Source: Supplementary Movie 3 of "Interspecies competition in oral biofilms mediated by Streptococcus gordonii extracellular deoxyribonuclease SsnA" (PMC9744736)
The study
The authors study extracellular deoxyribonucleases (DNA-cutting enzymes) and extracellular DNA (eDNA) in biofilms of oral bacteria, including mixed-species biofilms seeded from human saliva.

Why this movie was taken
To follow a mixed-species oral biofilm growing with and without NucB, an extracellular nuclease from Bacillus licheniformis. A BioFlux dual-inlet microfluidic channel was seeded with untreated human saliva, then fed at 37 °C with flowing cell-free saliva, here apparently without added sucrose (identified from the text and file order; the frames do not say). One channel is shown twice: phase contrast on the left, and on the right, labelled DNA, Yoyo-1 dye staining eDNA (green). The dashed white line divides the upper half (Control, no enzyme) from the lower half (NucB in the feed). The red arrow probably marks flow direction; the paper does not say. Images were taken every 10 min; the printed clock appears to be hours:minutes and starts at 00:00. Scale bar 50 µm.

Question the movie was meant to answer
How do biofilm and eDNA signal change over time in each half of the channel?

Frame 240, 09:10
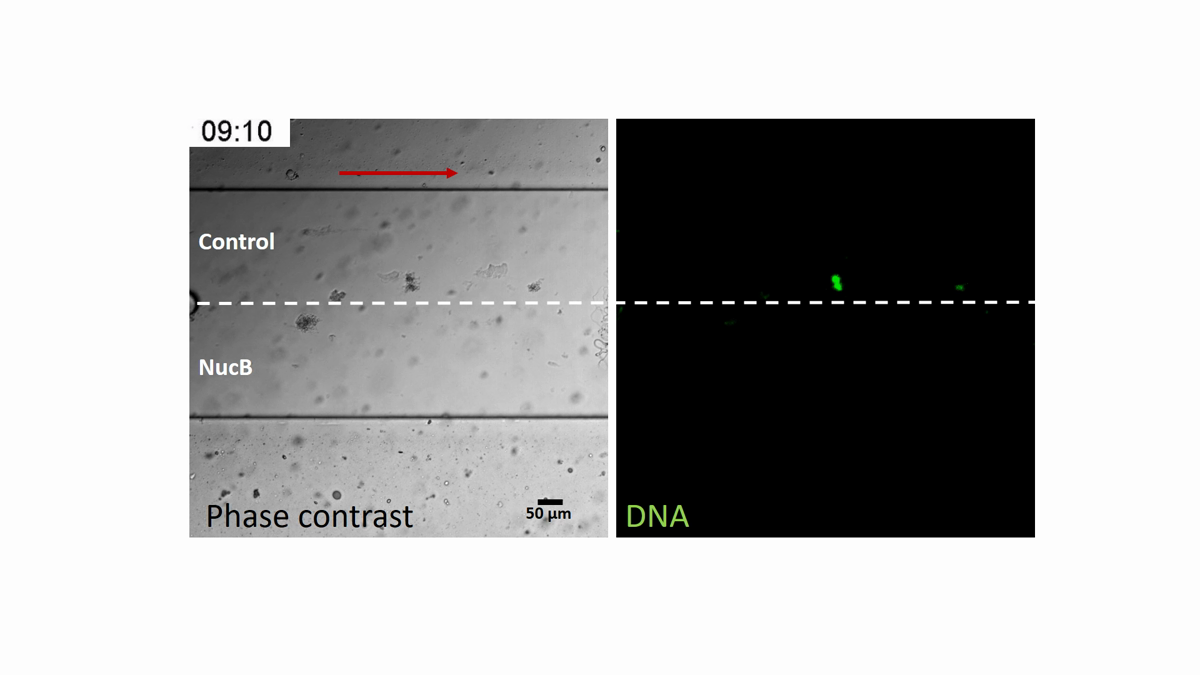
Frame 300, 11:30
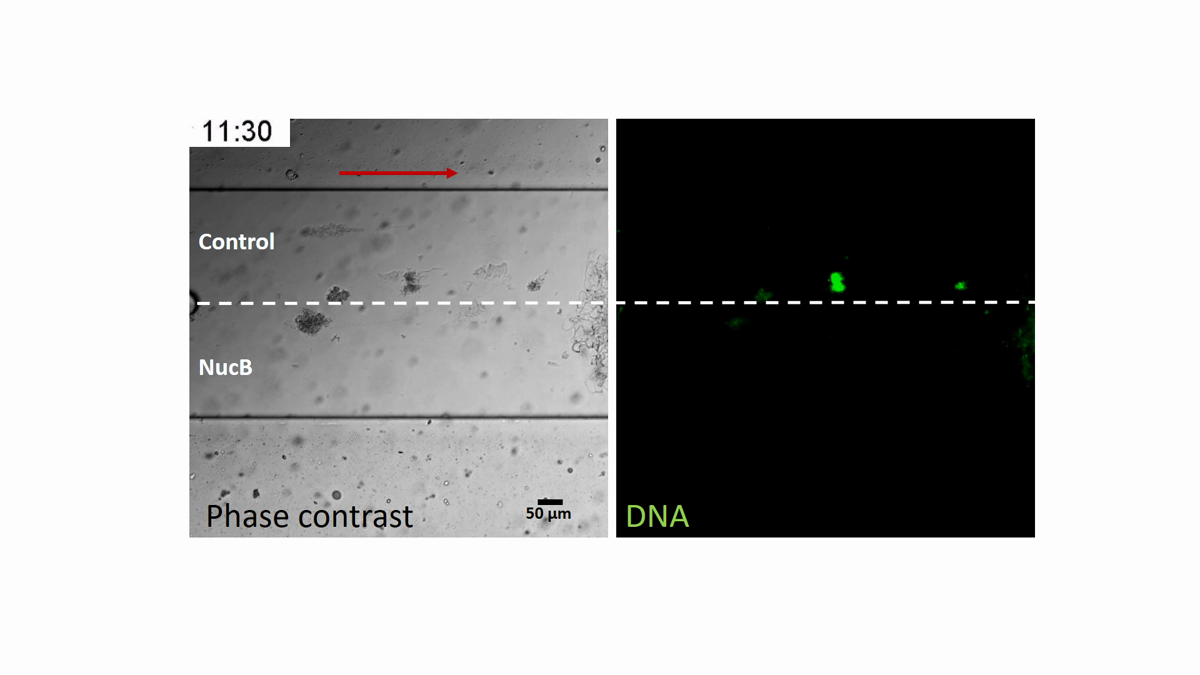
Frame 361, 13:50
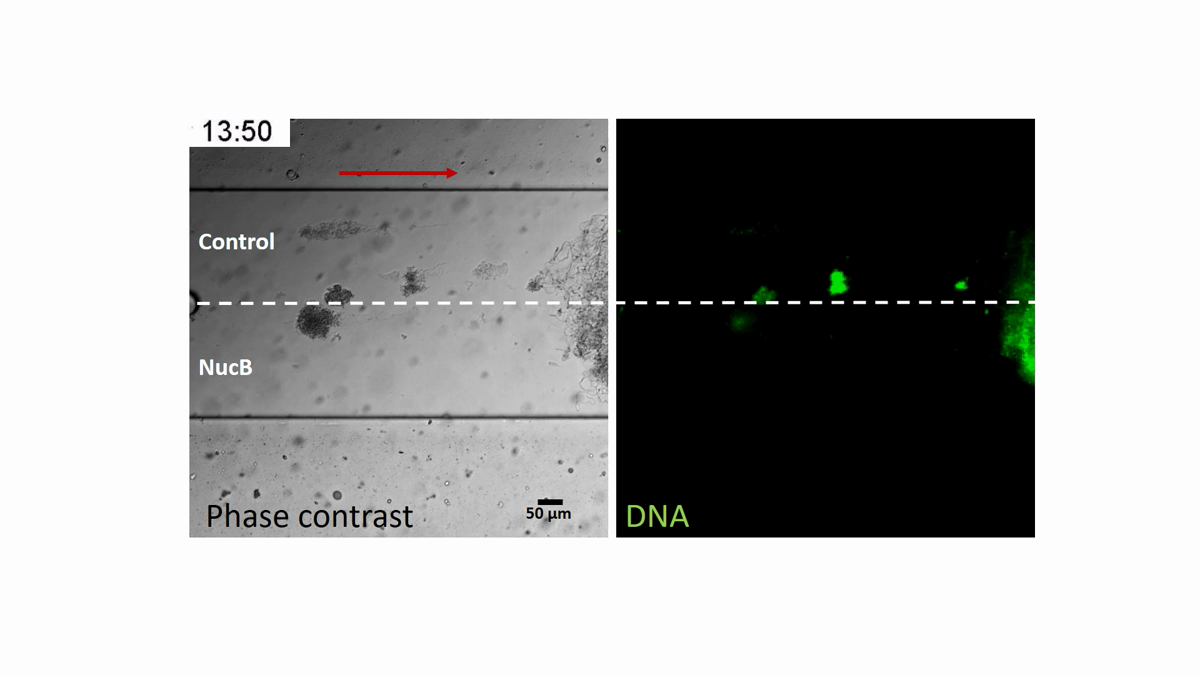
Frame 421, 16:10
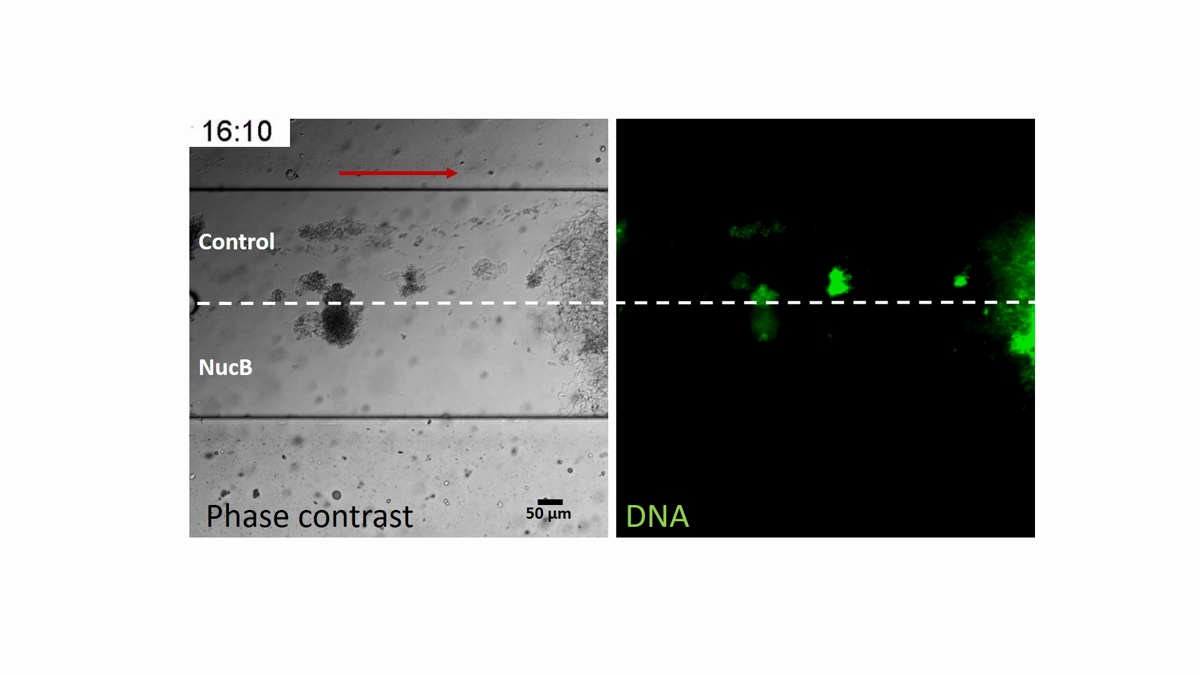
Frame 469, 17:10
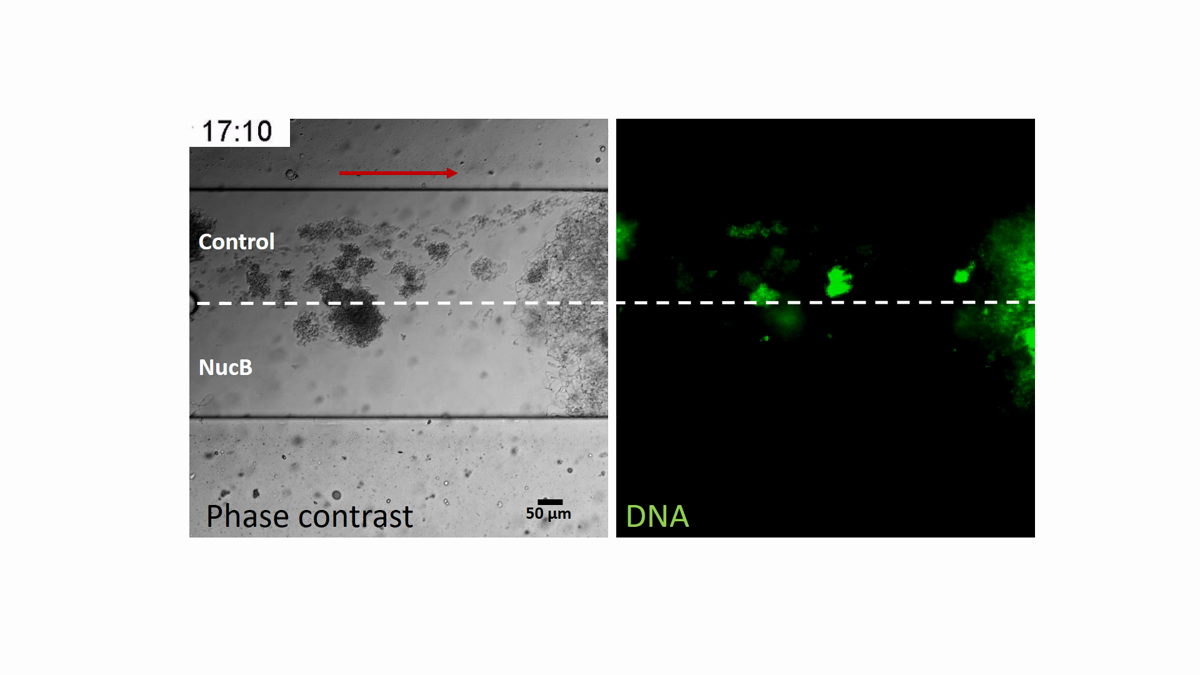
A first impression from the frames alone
The clump core slides downstream as one body and leaves an attached patch at its founding site. Seen: from about 14:20 the dense core creeps tens of micrometres downstream without breaking up, while a thin granular patch stays where the clump began and appears to thicken by the end. Yoyo-1 moves with the core and the patch is nearly unstained. Inference: the failure plane lies inside the clump, between a firmly attached basal layer and a cohesive core, so wall adhesion, basal cohesion and core cohesion are separable. NucB might weaken a DNA-dependent layer, but growing drag on a larger clump explains the slide equally well. The leftover patch could reseed growth.

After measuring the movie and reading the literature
Plaque clump slides downstream, leaving its thin base
In a saliva-grown oral biofilm, one clump suddenly begins creeping downstream and leaves a thin, barely stained patch where it was founded, which then thickens in place; this full sequence was seen once, and its cause was not tested.

What is missing comes first. There is one clump, no depth information, no size-matched control and no inactive enzyme. The cause of the slide is therefore untested.

The slide itself is real. For hours a clump grows at one spot just inside the NucB half, with its upstream edge fixed. Between two images near 14:10-14:20 its bulk starts to move downstream. The DNA centroid, still to within 0.2 px over the preceding 20 min, then moves about 2 px per image and ends about 45 px away, roughly 93 um by the printed bar. Stage drift is at most 0.1 px, and the right-edge mass shows no visible jump. The two followed control clumps stay put, but both are smaller.

The shape change is informative. The upstream edge retreats first and the clump darkens, as if riding up onto itself; it then travels, and late on stretches from about 30 to 45 px. So 'as one body' needs that limit. The bulk passes over a stained speck that moves less than 4 px, which suggests, without proving, an elevated core.

What stays is probably the old base. Its upstream border does not move, and a faint speck keeps its place from frame 196 onwards, though it was sought in a small window and fades near the display floor. Granule matching, the direct test, is weak. The patch loses about half its optical mass and regains some; growth and capture both fit. Its green signal is almost zero at densities where the young clump was visible, but the display is clipped.

Does NucB matter? It is not needed for clump creep in general: in the SsnA movie without sucrose, 2 of 2 tracked clumps move two to four times faster, one of them wholly in the enzyme-free half. Those clumps look like arrivals, however, so they do not test failure of a founder's base. In the two sucrose movies the large masses keep their bases. Growing drag on a cohesive clump over a better-attached base is the simplest account, at a nominal 0.5 dyn/cm2.

The source paper's passages and Figs 7 and 8 do not describe this; Fig. 8a shows another field. A resistant base and steady creep are each known. What is left is one oral example following both parts. Side-view stacks, and size-matched founder clumps with active and inactive enzyme, would decide the rest.

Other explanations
1. NucB weakened a DNA-dependent basal layer (about 20% as main cause). For: 1 of 1 NucB clump slid, 0 of 2 control clumps did; the patch is below the green floor. Against: enzyme-free creep in Movie 1, which shows NucB is not needed for creep in general, but those clumps look like loosely held arrivals and so do not test failure of a founder base. Display clipping can also make thin material read zero.
2. Patch is newly captured debris (about 10% for the original patch; about 35% for its later thickening). For: drifting clumps arrive late; weak texture match; late patch texture no longer matches frame 397 (r about 0). Against: unmoved border, founding speck, patch present as the core moves off.
3. Growth shifts the centroid (under 3%). Against: trailing edge retreats 33 px and founding-site OD falls.
4. Flow surge, stage jump or splice (under 5%). Against: checks. A brief impact between images is not excluded.
5. Rolling rather than sliding: cannot be separated; core texture matches are mostly 0.3-0.6 during the main slide.
6. The moving part was never tied to this base, for example attached to the ceiling (about 7%). Its continuous growth from the founding spot speaks against.

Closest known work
Nearest opened: PMC7889892, Chlorella biofilms under stepped erosion lose upper layers while the deepest layer stays; it cites bacterial reports of a resistant basal layer. Same: upper part goes, base stays. Differs: alga, imposed shear steps, erosion rather than slow travel of a cohesive mass.
PMC8352988 (opened): simulated viscoelastic biofilm whose centre of mass moves downstream at nearly constant speed over hours. Differs: model, no residual base or abrupt onset.
PMC11735801 (opened): Bacillus microcolonies as leaning pillars in laminar flow. Differs: no travel off the base in the passages read.
PMC8903893 (opened): salivary aggregates found biofilms; passages read do not cover sliding.
PMC9544383 (opening only): model of EPS, deformation and detachment.
From memory: rolling or migration of Staphylococcus aureus clusters under shear (Rupp, Stoodley 2005); not found in this index.
Left as new: one real-time oral example in which both parts are followed, with override of an attached speck and thickening of the patch.

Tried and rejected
Drift, duplicate and splice checks: no drift; a stuck clock is indicated. Common-mode jump: none visible. Texture proof of base continuity: failed to give a strong match although the same test found the static clump. Texture proof of rigid motion: inconclusive. Persistence of patch texture after frame 397: lost by frame 449, so the patch is remodelled or covered. Movie 1 automatic tracking mixes neighbours and the last frame is blank; only two clear tracks used. 'NucB is required for clump creep' rejected; 'NucB contributed here' is not rejected.

